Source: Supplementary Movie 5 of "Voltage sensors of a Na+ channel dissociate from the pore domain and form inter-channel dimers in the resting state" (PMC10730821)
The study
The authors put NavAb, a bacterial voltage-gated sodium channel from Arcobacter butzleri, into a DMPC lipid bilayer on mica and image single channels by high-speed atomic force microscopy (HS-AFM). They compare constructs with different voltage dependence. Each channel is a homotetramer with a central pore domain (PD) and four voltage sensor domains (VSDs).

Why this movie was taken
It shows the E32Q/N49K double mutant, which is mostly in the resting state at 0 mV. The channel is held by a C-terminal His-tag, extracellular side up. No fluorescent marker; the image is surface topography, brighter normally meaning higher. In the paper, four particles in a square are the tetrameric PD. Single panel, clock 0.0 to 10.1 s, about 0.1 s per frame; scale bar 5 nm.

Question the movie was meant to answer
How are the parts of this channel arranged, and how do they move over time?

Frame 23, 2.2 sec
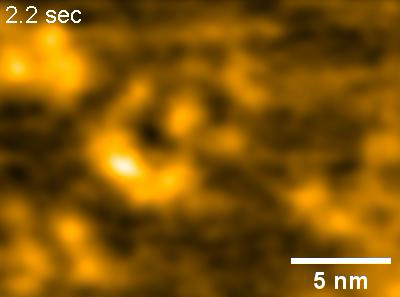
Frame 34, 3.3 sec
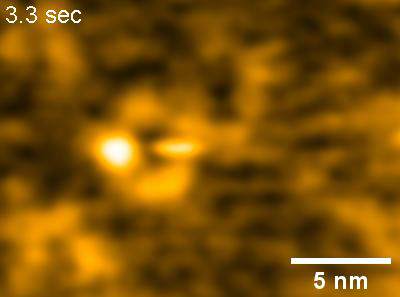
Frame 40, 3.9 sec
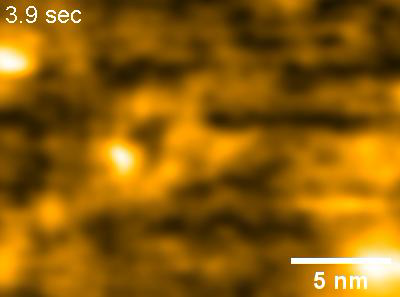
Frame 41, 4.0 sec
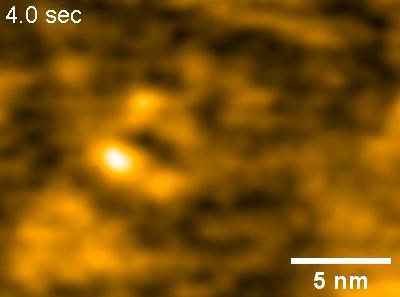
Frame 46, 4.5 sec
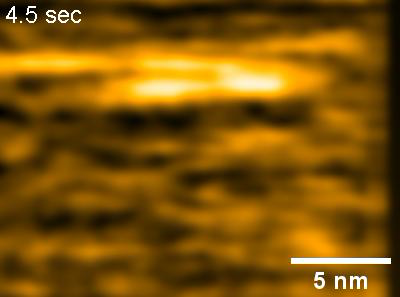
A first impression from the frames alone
The pore swivels about 15-20° while the suspected voltage sensors keep their bearings. Frames: the line joining the tall subunit to its opposite partner, and the line across the other pair, tilt in the same sense at 2.0-2.4 s and again from 2.8 to 6.5 s, then return by 6.6 s. By the notes' measurements the surrounding patches stay within about 2°, so a rotated or sheared image is an unlikely cause. Known: each sensor is joined to the pore by a linker. Inference: these linkers or the His-tag anchor are flexible enough for the core to turn without carrying the sensors. The background does not describe such rotation of the core.

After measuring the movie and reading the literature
Channel core swivels; distant sensor patches stay put
In one sodium channel (1 of 1 of this mutant filmed) seen by fast atomic force microscopy, the image of the four-part pore turns by about 18 degrees, stays turned for about half the movie and turns partly back, while the patches taken to be detached voltage sensors do not turn with it; the paper already plots this rotation as the main motion of what appears to be the same molecule, but not its timing or size.

What cannot be tested here comes first. There is one E32Q/N49K movie, one channel and one long episode; no retrace scans, altered linkers or currents. What is seen is a turn of the pore image; why it turns is untested.

The turn is there. A four-fold fit gives 1.7° in frames 1-17, 19.6° in 18-66 and 7.4° in 67-102. Any three of the four subunits give the same answer, 17-20° in the long episode, and the motion overlaps 0.98 with rigid rotation. Known rotations put into real frames are recovered. Scan distortion is unlikely: the outer patches turn by about 1° as a set, and the nearest patch, upper right, stays within about 1.5° in frames 30-66. The first reader's timing needs correcting: the turn begins at frame 18, lapses at 26-28 and is only partly undone at 67.

Several results limit this. The relative height of the bottom and left lobes falls as the pore turns, correlation -0.55, which a tilt or a changed tip could also cause. Frames 20-25 are noisy. Two steps describe the time course better than a random walk, but the break points were searched for, and a simple two-level model does less well. The wild-type movie also shows small shifts of about 4°; N49K shows none; neither shows an 18° step (0 of 2).

The best explanation is real rotation of a pore no longer braced by its sensors, about 70%. Flexible linkers as the reason are inference, about 40%: anchor slip, tilt or tip pushing would look alike, and the authors say they cannot tell which sensor is joined to which pore subunit.

The source paper largely has this. Fig. 3l, apparently this channel, plots a first component with the pore subunits moving counter-clockwise round the ring while two far sensor particles hardly move. Supplementary Fig. 8 shows rotational pore modes in Mol. 1 and both Mol. 2 tracks, less clearly in Mols 3 and 4; Supplementary Fig. 7 shows mostly small pore vectors for N49K. The text calls coupling minor in this mutant, and the reviewer reply mentions a symmetric rotational pore mode. The nearest other paper opened, on SthK, reports a 25° rotation of ligand-binding domains, a different motion. Left as new is the size and time course of the turn in one molecule: a real but small addition.

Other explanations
(1) Tip-shape change, tip pushing or tilt of the tall pore, about 25%. For: bottom/left ratio follows the angle (-0.55); a failed scan lies inside the episode. Against: angle is unchanged across that failed scan, patches keep shape (correlations mostly 0.95-1.00), all lobes turn. Trace/retrace would decide; not available. (2) Scan shear or drift, under 5%: patches turn by about 1° and both pore lines turn equally. (3) Whole channel with sensors turns, about 5%: patches do not follow. (4) Fit artefact or noise, under 5%: injected rotations recovered, leave-one-out stable. (5) Patches belong to other channels or are not sensors, about 20%, compatible with real rotation: authors say connections cannot be determined from images; then stillness says nothing on linkers. (6) Slow wander rather than steps: less favoured (BIC 704.5 against 692.2) but not excluded. (7) Gating change: no current recorded; pore radius 41 to about 38-39 px and does not return with the angle: cannot tell.

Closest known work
Nearest, opened: PMC10730821 (source): same construct, apparently same channel, rotational pore mode weakly coupled to detached sensors; left as new: the size (about 18°) and the time course, in one molecule. PMC6162275 (SthK HS-AFM, opened at its rotation passages): 25° clockwise rotation of cyclic-nucleotide-binding domains relative to the pore on cAMP; similar size, different domain, ligand-driven. Not opened, search openings only: PMC5034309 (MloK1 HS-AFM, single channels switching between heights), PMC4165275 (X-ray tracking of twisting in AChBP/nAChR), PMC7496922 (scanning tip can disturb binding in HS-AFM).

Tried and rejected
Peak tracker hit its sector limits and gave contradictory angles; replaced. Scan shear, stretch and field rotation rejected. Single tall subunit as cause rejected by leave-one-out. Upper-right patch following the pore: first suspected (+4°), but it is displaced as much in 26-28 when the pore is back, and not in 30-66. Centroid bearings of patches correlate weakly with angle, -0.30 to 0.20. Clean two-state switching not accepted: two searched steps fit better than the two-level Markov model and the last third rests at 7-8°. Movies 1 and 6 not opened.

